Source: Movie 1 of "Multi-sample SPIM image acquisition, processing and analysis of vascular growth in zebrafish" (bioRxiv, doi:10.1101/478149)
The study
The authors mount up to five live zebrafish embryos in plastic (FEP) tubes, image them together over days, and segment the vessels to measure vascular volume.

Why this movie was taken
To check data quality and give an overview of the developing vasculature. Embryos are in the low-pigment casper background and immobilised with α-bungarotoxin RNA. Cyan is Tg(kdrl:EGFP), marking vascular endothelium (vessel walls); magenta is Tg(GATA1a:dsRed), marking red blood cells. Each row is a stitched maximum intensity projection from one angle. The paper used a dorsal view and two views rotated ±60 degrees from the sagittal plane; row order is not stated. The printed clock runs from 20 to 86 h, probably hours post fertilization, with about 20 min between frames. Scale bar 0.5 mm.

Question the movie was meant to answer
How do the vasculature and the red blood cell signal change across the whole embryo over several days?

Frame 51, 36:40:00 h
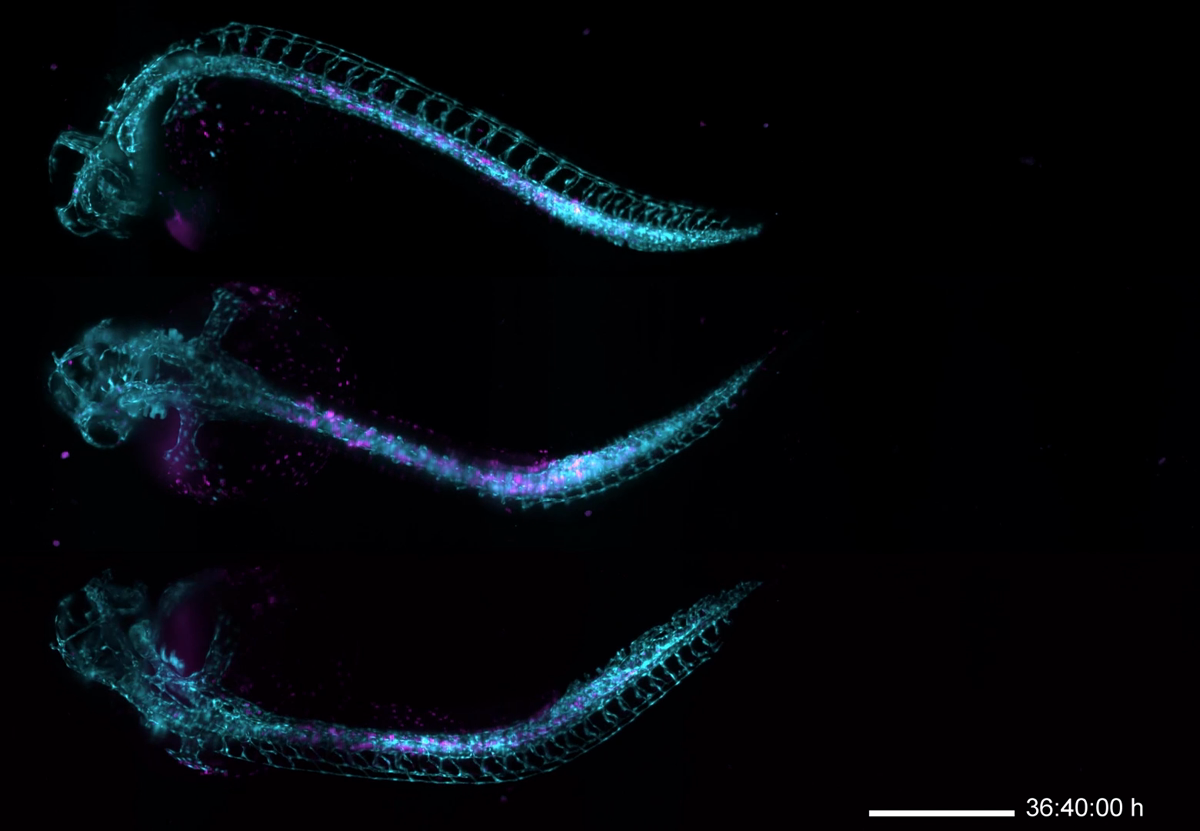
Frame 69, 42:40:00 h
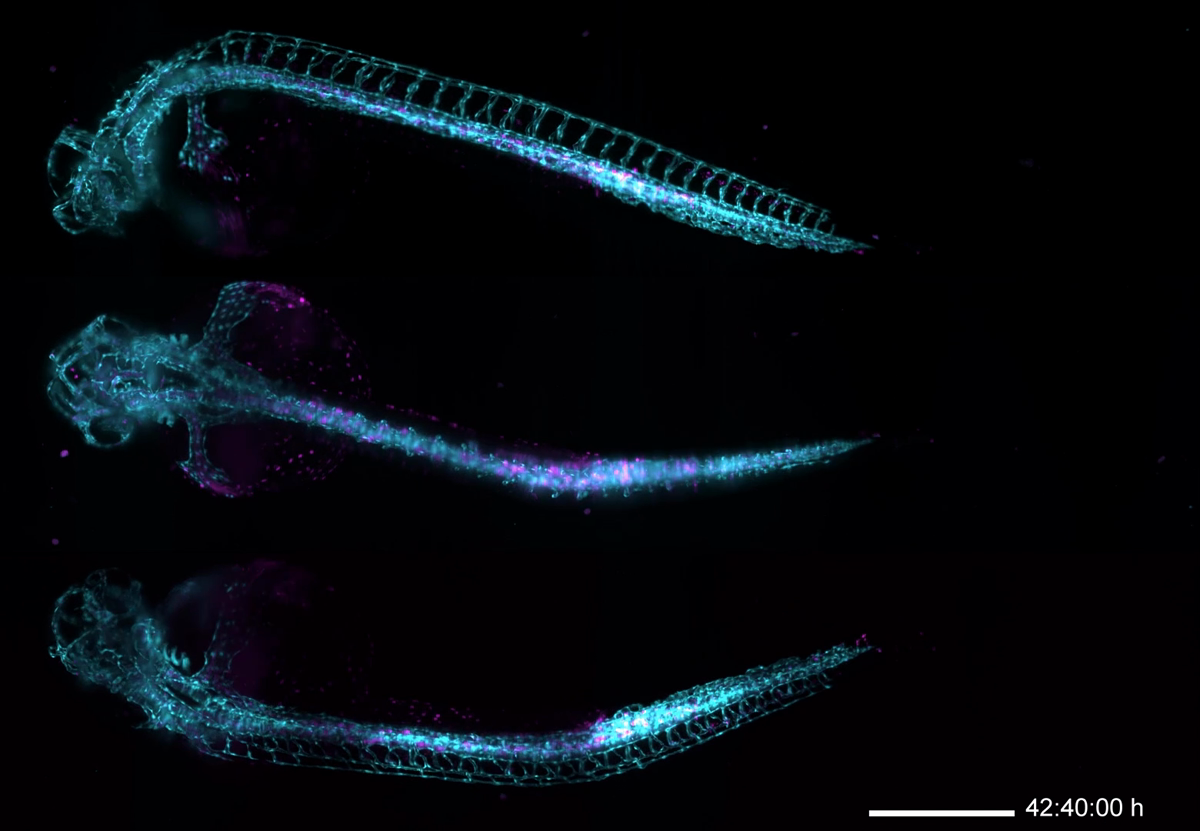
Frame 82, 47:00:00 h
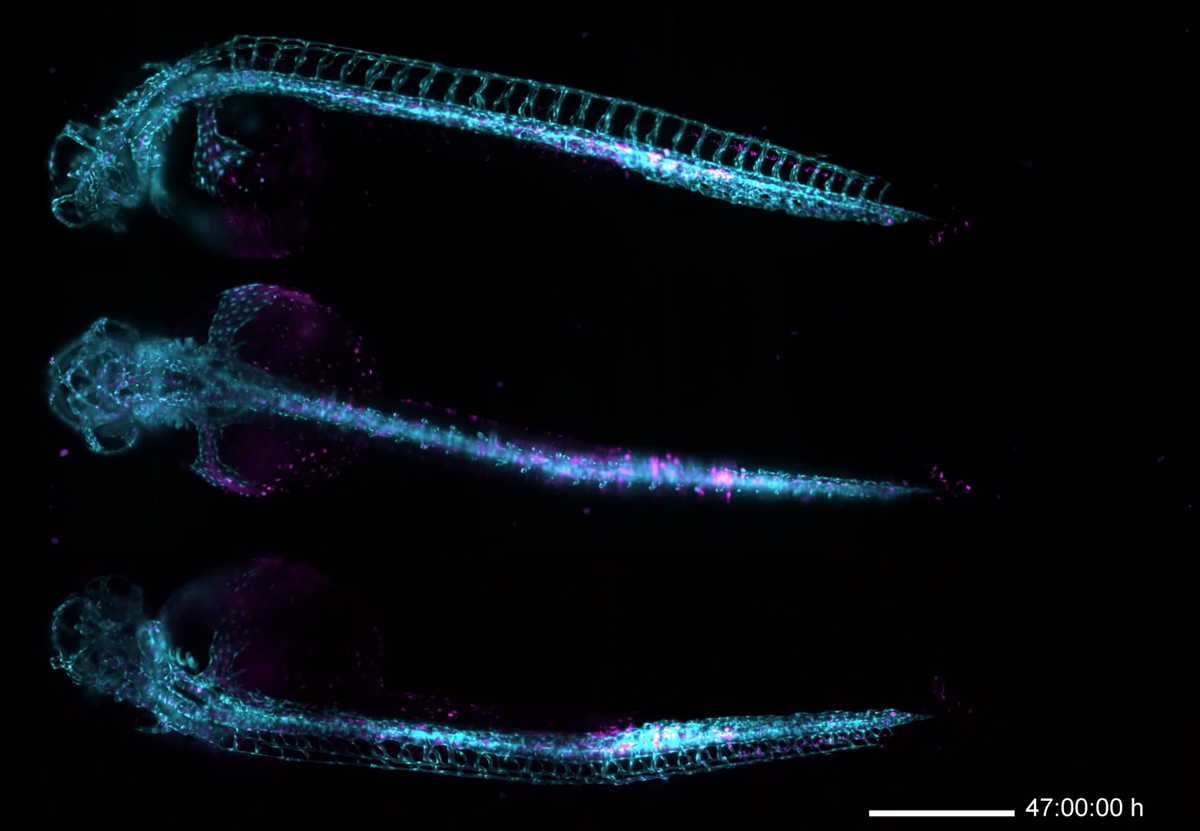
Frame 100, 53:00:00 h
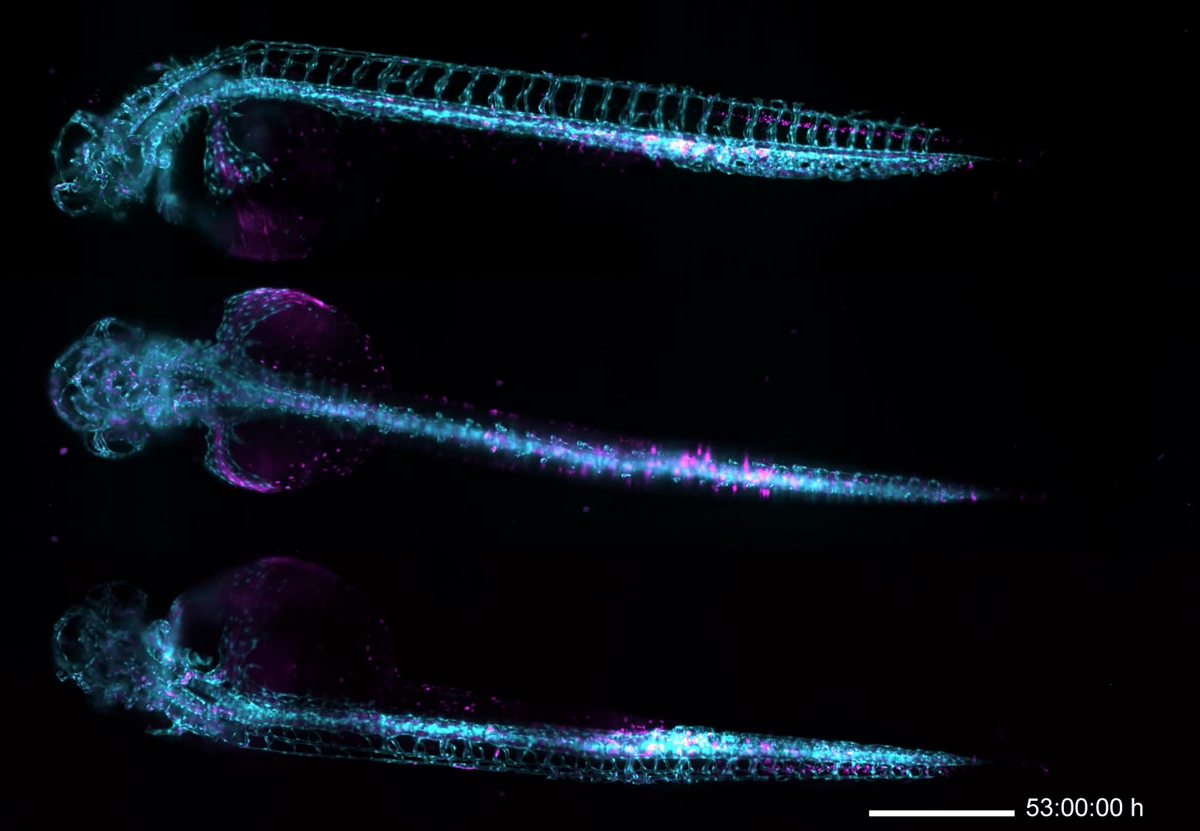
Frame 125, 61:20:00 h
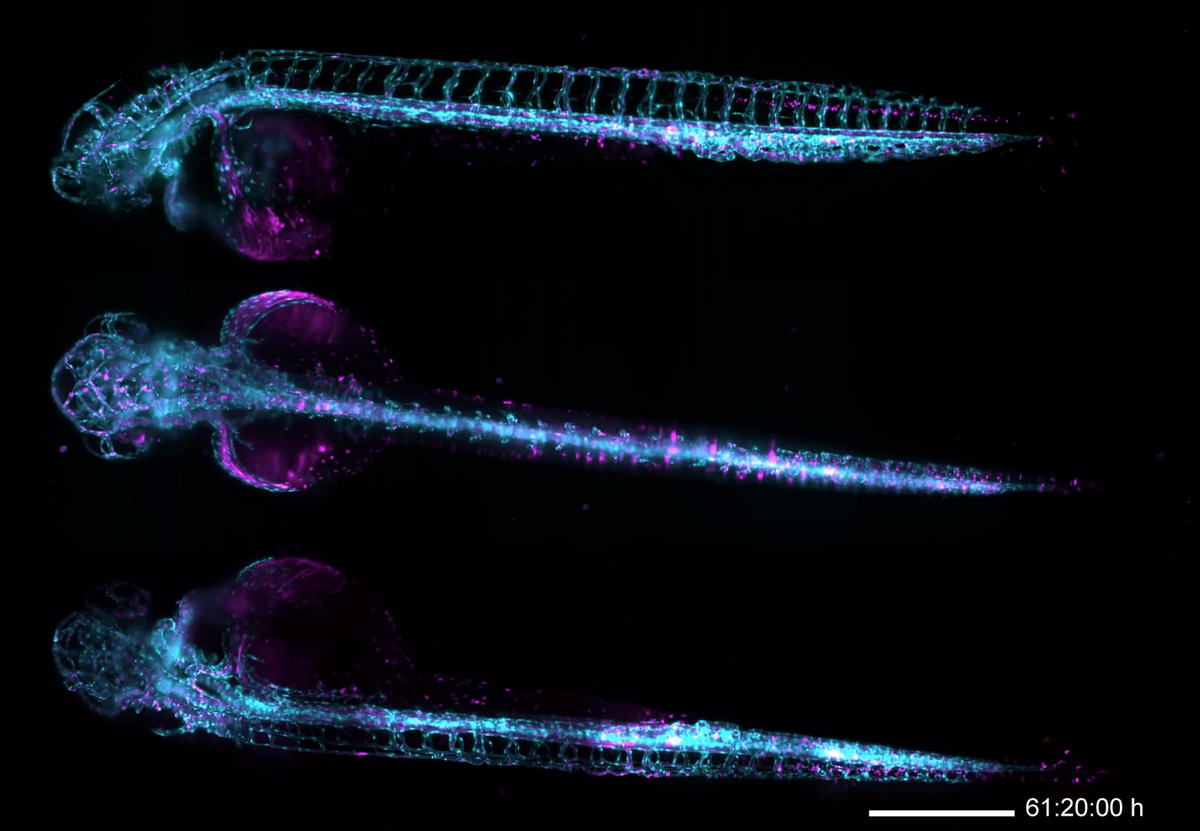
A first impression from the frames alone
Joined trunk ladder stays almost free of red cells for about a day. Seen: kdrl:EGFP shows neighbouring sprouts joined along most of the trunk by about 31 h. gata1:dsRed is nearly absent from these vessels until short stretches appear at about 52 to 53 h. Single intersegmental vessels fill from end to end from about 58 h, different ones at different times. dsRed cells are already changing place over the yolk from about 27 h and in the head from about 42 h. Established: intersegmental vessels in other embryos usually open and carry blood well before 52 h. Inference: the vessels may carry plasma only, because red cells are few or are skimmed away at the branch points. Late lumen opening or weak cardiac drive is also possible.

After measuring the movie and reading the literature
Red cells reach trunk side vessels late
In 3 of 3 zebrafish embryos the small vessels between the body segments join up many hours before red blood cells are clearly seen in them, but the movies cannot tell whether this is because few bright cells are circulating, because cells are skimmed away, or because the vessels are not yet carrying flow.

The tests that would settle cause (a plasma tracer, high-speed flow, red-cell counts) cannot be run on these movies. What follows separates what is seen from what is inferred.

Seen. The small vessels between the segments (ISVs) and the dorsal vessel that joins them form a ladder. In the main embryo it joins progressively: dorsal continuity is about half at 30-32 h, 0.89 at 36-38 h and complete by 42 h. With the EGFP copy removed from red, no short-lived red spots are scored at 32-38 h. At 33-46 h, 22 of 23 detections are one drifting object, leaving one weak event in 39 time points. Dashes appear near 53 h, whole ISVs from about 58 h, and a third of vessel area is red by 80-84 h. Caudal red dots from about 43 h lie outside the vessels. Movie 2 adds two independent embryos, with first clear cells at about 44-47 h and 55-57 h; its top row is the same embryo again. So the gap is present in 3 of 3 embryos, though the folded one is poorly measured early.

Timing test. I compared when moving red signal reaches 20% of its 70 h level in yolk, head and ladder. The ladder follows the yolk in 3 of 3 embryos, by about 3-10 h. Against the head the order is mixed: the head is first in one, the ladder in two. Embryo order agrees between yolk and ladder, which has a 1 in 6 chance with three embryos. Onsets move by hours with the criterion. My first reading, simple coincidence, is therefore too strong.

Inferred. I give about 50% to few or dim circulating cells plus normal low ISV haematocrit, 30% to ISVs not yet carrying flow, 15% to missed cells. Stationary red patches in the axial vessel beyond 50 h fit late cell release. The lag behind the yolk speaks against supply alone. Lumen is unresolved, and yolk cells at 36-45 h are barely above threshold, so dim ISV cells may be missed. Normal traffic by bright cells is unlikely, given at most about 40 ms per image and one event in about 800 vessel-snapshots.

Known. I found no comment in the source text, its four figures or the supplement parts read. The nearest paper, PMC6737902, saw no gata1:dsRed cells crossing primary ISVs before or at venous connection, with plasma in only 27-30%. Low ISV haematocrit and sporadic entry are also known. What is left is a longer, whole-trunk case of a known red-cell-free stage in three mounted embryos, with no unmounted or uninjected control.

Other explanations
1) ISVs not yet carrying flow end to end (lumen or connection to veins): about 30%, raised because the ladder lags the yolk in 3 of 3. For: PMC6737902 found plasma in only 27.3% and 30.4% of primary ISVs at venous connection, and no red cells in 18 ISVs. Against: PMC8977097 describes the DLAV as almost fully lumenised by 48 hpf (86.4% of wild-type segments under tricaine). ISV width is steady at about 4 px at 28-56 h, at the resolution limit, so lumen is untested.
2) Red cells pass but are missed: about 15%. At most about 40 ms per image (computed from 75 volumes, 200 planes, 2 colours in 20 min) and about 800 snapshots argue against normal traffic by bright cells. Dim cells remain possible, as yolk cells are near threshold.
3) Weak heart drive or a mounting effect: about 5%, untestable. α-Bungarotoxin RNA alone did not change DLAV formation or lumen (PMC8977097). Fig. 1C shows embedded fish 5% shorter at 72 hpf, none at 48 hpf.
4) Display scaling: unlikely to create the gap, as axial dsRed is visible throughout, but it affects onset times.

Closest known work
Nearest: PMC6737902 (opened). Same gata1:dsRed marker; no red cells crossing primary ISVs before or at connection to venous sprouts (18 ISVs, 7 embryos), and only a minority carry plasma. Differs: followed only around venous connection. Left as new: the gap lasting to about 44-57 h along the whole trunk in 3 embryos, and its timing against yolk and head.
PMC10721208 (opened): low ISV haematocrit, some 2 dpf mutants with no ISV red cells. Differs: mutants, knockdown and modelling.
PMC9251365 (opened): sporadic red-cell entry into arterial ISVs and plasma skimming, 2-6 dpf. Differs: no onset time in the passages read.
PMC8977097 (opened): DLAV lumen at 48 hpf; bungarotoxin control.
PMC6294260 (opened): ISV remodelling with and without erythrocytes.
PMC5747476 (abstract only): red-cell partition in trunk vessels.

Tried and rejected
My first reading, that ladder filling coincides with a rise elsewhere in every embryo: narrowed after a check, as the ladder lags the yolk in 3 of 3 and the head order is mixed (head first in 1, ladder first in 2). Raw red channel: copies EGFP. Thresholds 10 and 15: EGFP texture. Main-embryo transients at 38-46 h: one drifting object. Caudal dots as filling: outside EGFP. ISV width as a lumen test: not informative. Axial-vessel onset: uninformative. Movie 2 row 1 as a repeat: same embryo.

